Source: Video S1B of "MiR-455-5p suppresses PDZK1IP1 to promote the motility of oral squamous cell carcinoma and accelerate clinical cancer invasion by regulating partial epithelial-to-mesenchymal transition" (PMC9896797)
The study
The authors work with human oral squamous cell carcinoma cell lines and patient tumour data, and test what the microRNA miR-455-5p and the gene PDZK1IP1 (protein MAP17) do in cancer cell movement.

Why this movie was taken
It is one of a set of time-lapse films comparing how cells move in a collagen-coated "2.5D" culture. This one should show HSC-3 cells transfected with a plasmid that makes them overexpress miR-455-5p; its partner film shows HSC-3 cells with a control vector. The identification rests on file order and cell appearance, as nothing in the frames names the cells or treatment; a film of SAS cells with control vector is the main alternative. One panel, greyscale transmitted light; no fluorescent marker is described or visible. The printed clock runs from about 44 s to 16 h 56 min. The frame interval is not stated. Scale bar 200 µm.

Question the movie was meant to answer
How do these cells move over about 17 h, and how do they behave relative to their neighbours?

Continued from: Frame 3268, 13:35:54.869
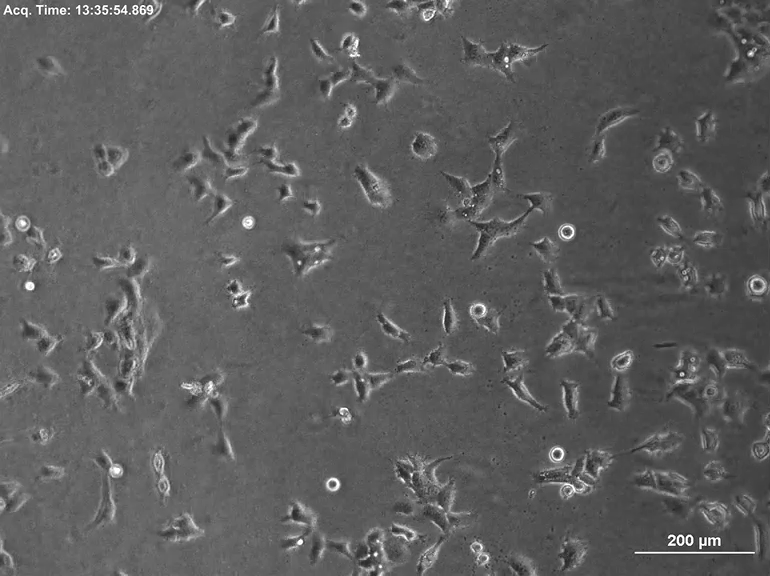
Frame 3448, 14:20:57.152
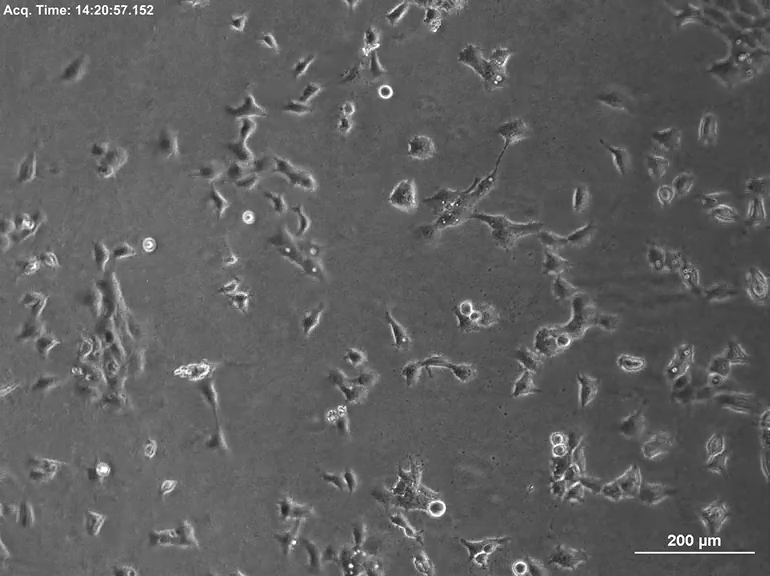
The cells complete the last wave of rounding as divisions, and some daughters help lengthen the groups. All four rounded cells cleave: the lone one at lower centre by 13:50, the lone one near the right-hand column by 14:00, and the two against neighbours by 14:20. This confirms mitosis. The lower-centre daughters flatten within about half an hour but stay separate from nearby groups.

The daughters beside the column respread at its top by 14:10. Meanwhile its lower end takes in a nearby pair. By 14:20, elongated cells nearly or fully link the column to the spread central group, whose upper arm is drawn out to a thread, probably under tension.

Contacts fail elsewhere. The central chain parts by 13:50 into a compact cluster and a small arch, and the main group's core loses its lower cells. The lower-right group drops its strand, then contacts another pair.

New roundings begin on the core, within the column and on isolated cells; their outcomes are open.

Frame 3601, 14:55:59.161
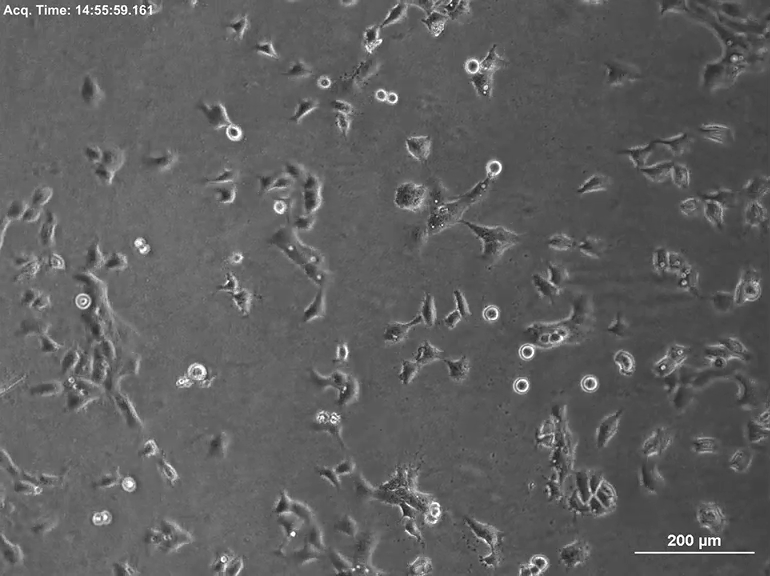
The cells are dividing heavily while giving up one long linkage and assembling another. Most open roundings prove mitotic: the isolated cell near the top elongates at 14:45 and cleaves by 14:50, one beside the upright left island cleaves by 14:45, and the round cell on the spiky lower core becomes a doublet by 14:55.

The connection between the spread central group and the right-hand column parts by 14:35–14:40. The end cell of the group's upper arm rounds by 14:35 but keeps its process, and the arm shortens and thickens beneath it. Mitotic rounding, if that is what this is, thus need not sever a contact. Three spindle-shaped or spread cells in or near the column also round, probably a new mitotic wave.

The upper-left chain breaks as one member rounds. Its remaining arch curls downward, meeting the spread cells below, which gain a lower cell, making a nearly continuous strand about 250 µm long. The lower-right group packs into compact blocks.

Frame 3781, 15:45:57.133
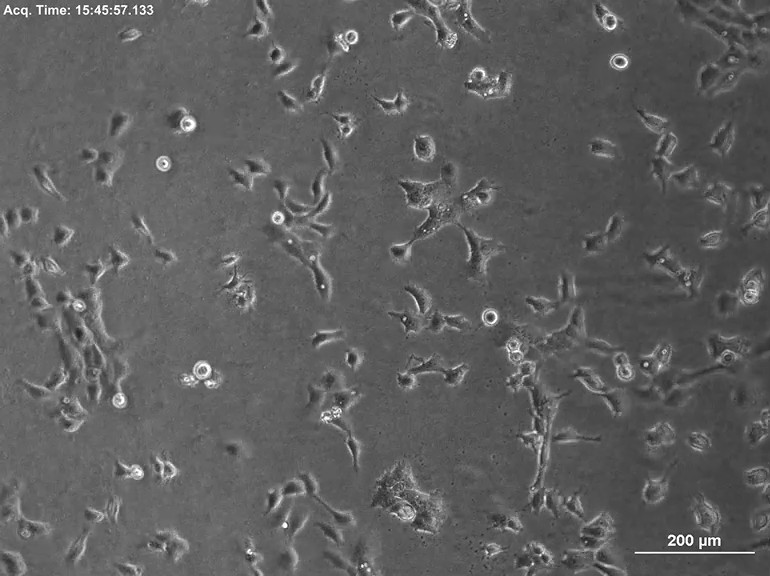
The cells finish a mitotic wave while turning compact groups back into strands. Beside the right-hand column, three rounded cells become doublets, one by 15:15 and two more by 15:35, so most of the suspected wave was mitotic; another nearby stays round throughout. The blocky group below draws out by 15:25 into a slender strand that reaches two of these doublets by 15:35, making a line nearly 300 µm long, while its packed lower cells disperse.

The spread central group supports the idea that rounding need not cut a contact: its round end cell stays attached, probably divides around 15:15 and has respread by 15:45. The group also takes in the neighbour on its left, then extends a cell on a thin neck.

Elsewhere, the upper-left strand loses its lowest cell by 15:05, yet its upper cells open into a fan still joined to the rest. The spiky lower core bridges to cells on both sides by 15:20–15:25, then loses both links and compacts by 15:35, so traction probably soon overcame those new contacts.

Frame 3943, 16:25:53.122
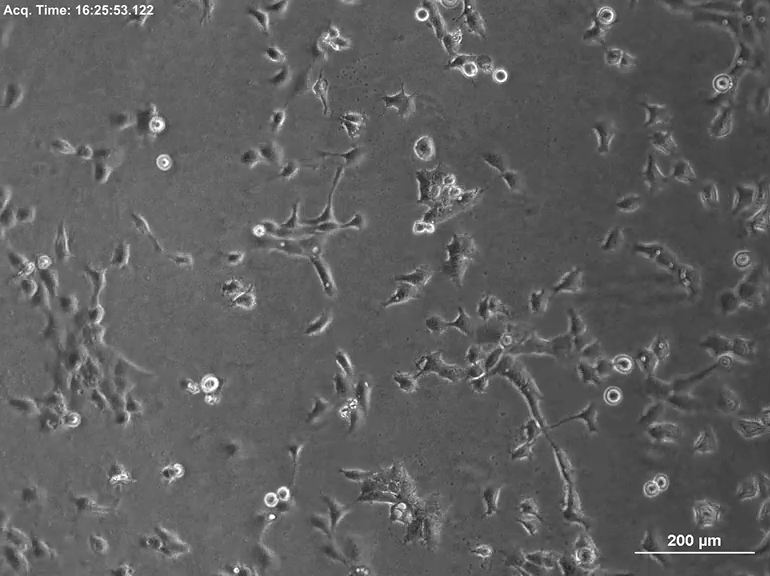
The cells keep stretching some groups while another contracts and divides. The spread central group's necked cell rounds by 15:50, loses its neck, and sits against the group's edge by 15:55. It becomes a doublet there by 16:25, so this daughter pair is retained. A second member rounds by 15:55 and also appears to have divided. Meanwhile the group's lower arm detaches by 16:05 and compacts, and its right-hand cells leave, so only part of its cohesion holds.

To its left, the fan opens into a star. An upper cell draws out a thin bridge, and the edges between anchored tips turn concave, probably as actomyosin tension runs between adhesions.

The right-hand strand sways and lengthens to about 300 µm, while its top gathers nearby cells by 16:25. The persistently round cell there becomes less refractile and settles against the group, suggesting re-adhesion rather than death. At lower right, an isolated cell rounds by 15:50 and cleaves by 16:25.

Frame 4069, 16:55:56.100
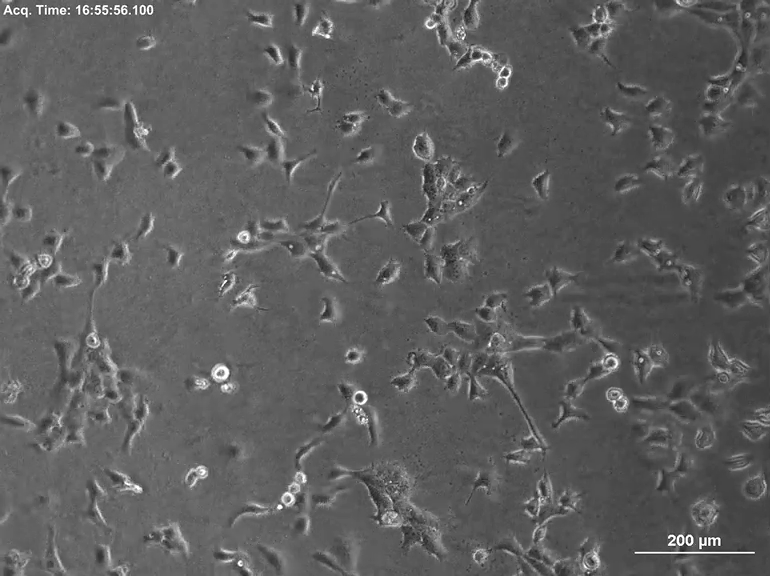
The cells end the film as they have behaved throughout, dividing within groups while their stretched links form and fail. The right-hand strand thins along its upper half as its lower cells bunch up by 16:40. By 16:55 only a fine thread seems to join them, probably because contraction below strains the link. The star group also loses its upper cell, and its right-hand cell crawls off on a thin tether.

Division continues within linked groups. In the lower centre, elongated cells and two rounded ones form a nearly continuous line by 16:40, and one rounded cell cleaves by 16:55 without leaving it. At the far left, a bridging cell rounds by 16:35, yet its process persists as a long thread. The spread central group's edge doublet flattens in place by 16:40, and the group reaches its lower neighbour by 16:55. Several other rounded cells cleave.

Over 17 h, contacts were cohesive but reversible. Linking this to miR-455-5p needs the control film.

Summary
These carcinoma cells crawl on collagen, probably by actin-driven protrusion and actomyosin contraction, while adhesions join them into temporary groups. At the start they are sparse: single cells, pairs, a chain and compact islands. By 2 h some single cells have shifted tens of micrometres, while larger islands move less but rearrange internally. Groups then alternate between extension and compaction. Separate units form a column by 5:30, swing into an oblique band by 6:30 and tear by 7:15. A cable drawn from that group by 9:50 lasts over an hour and parts by 11:15, leaving a compact core that extends arms again by 11:40. Later, a central chain forms by 13:00 and breaks by 13:50, and a strand near 300 µm long assembles by 15:35 and thins to a thread by 16:55. Division continues throughout, and the area covered by cells rises from about 12% to 28% of the field. Rounded cells repeatedly cleave and respread, and many daughters stay beside neighbours, so groups grow by division as well as by migration. A few round or blebbing cells probably die.

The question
The movie answers this partly. The cells move both singly and in loose, changing groups. Neighbours join, stretch together, exchange members and separate, so cohesion is local and reversible. Isolated, spread cells end about 13 µm from where they began each hour (median) along a path of about 31 µm, the fastest tenth exceeding 50 µm, with no common direction. Movement is thus mostly wandering. These figures favour slower cells that stay apart long enough to follow. The 0:00, 7:15 and 11:15 frames show small islands, a large band that has just torn, and its broken cable; those at 13:35 and 16:55 show other groups relinked into chains, branches and strands.

The film that shares this one's timing and scale, probably the vector control, gives nearly the same isolated-cell figures (about 13 µm net, 31 µm path) and also forms groups and strands. Its cells start sparser and cover 9% to 18% of the field, so any difference in grouping is confounded by density. One field per condition, with neither labelled, therefore shows no clear effect of miR-455-5p on single-cell movement and cannot exclude one on collective behaviour.

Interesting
Mitotic rounding need not break contacts. A round end cell kept its attachment from 14:35, probably divided near 15:15 and respread within its group. Other epithelia differ: pseudostratified Drosophila cells lower E-cadherin as they round (PMC7132200), while α-catenin phosphorylation rises in mitosis and helps resist rounding and barrier leak (PMC11744050). I am fairly confident of the contact, less of its molecular basis; E-cadherin and histone reporters, with junction blocking, would test it.

Links often thin to threads before parting, and groups then compact, as with the cable at 11:05–11:15. This suggests that contractile tension limits group size. Confidence is moderate, since crawling alone could also pull cells apart. Laser cutting of links, traction microscopy and low-dose myosin inhibition would distinguish these.

Daughters re-adhere at very different rates, and mitosis itself varies: one cell stayed round for nearly three hours before dividing at 4:10, others for about 40 minutes. Some daughters flatten within half an hour, while a doublet cleaved by 10:50 flattened only by 12:25. The variation is clear, its cause unknown; uneven collagen, integrin activity or cell-cycle stress are candidates. Tracking many divisions with adhesion and cell-cycle reporters on uniform collagen, with and without miR-455-5p, would test this.

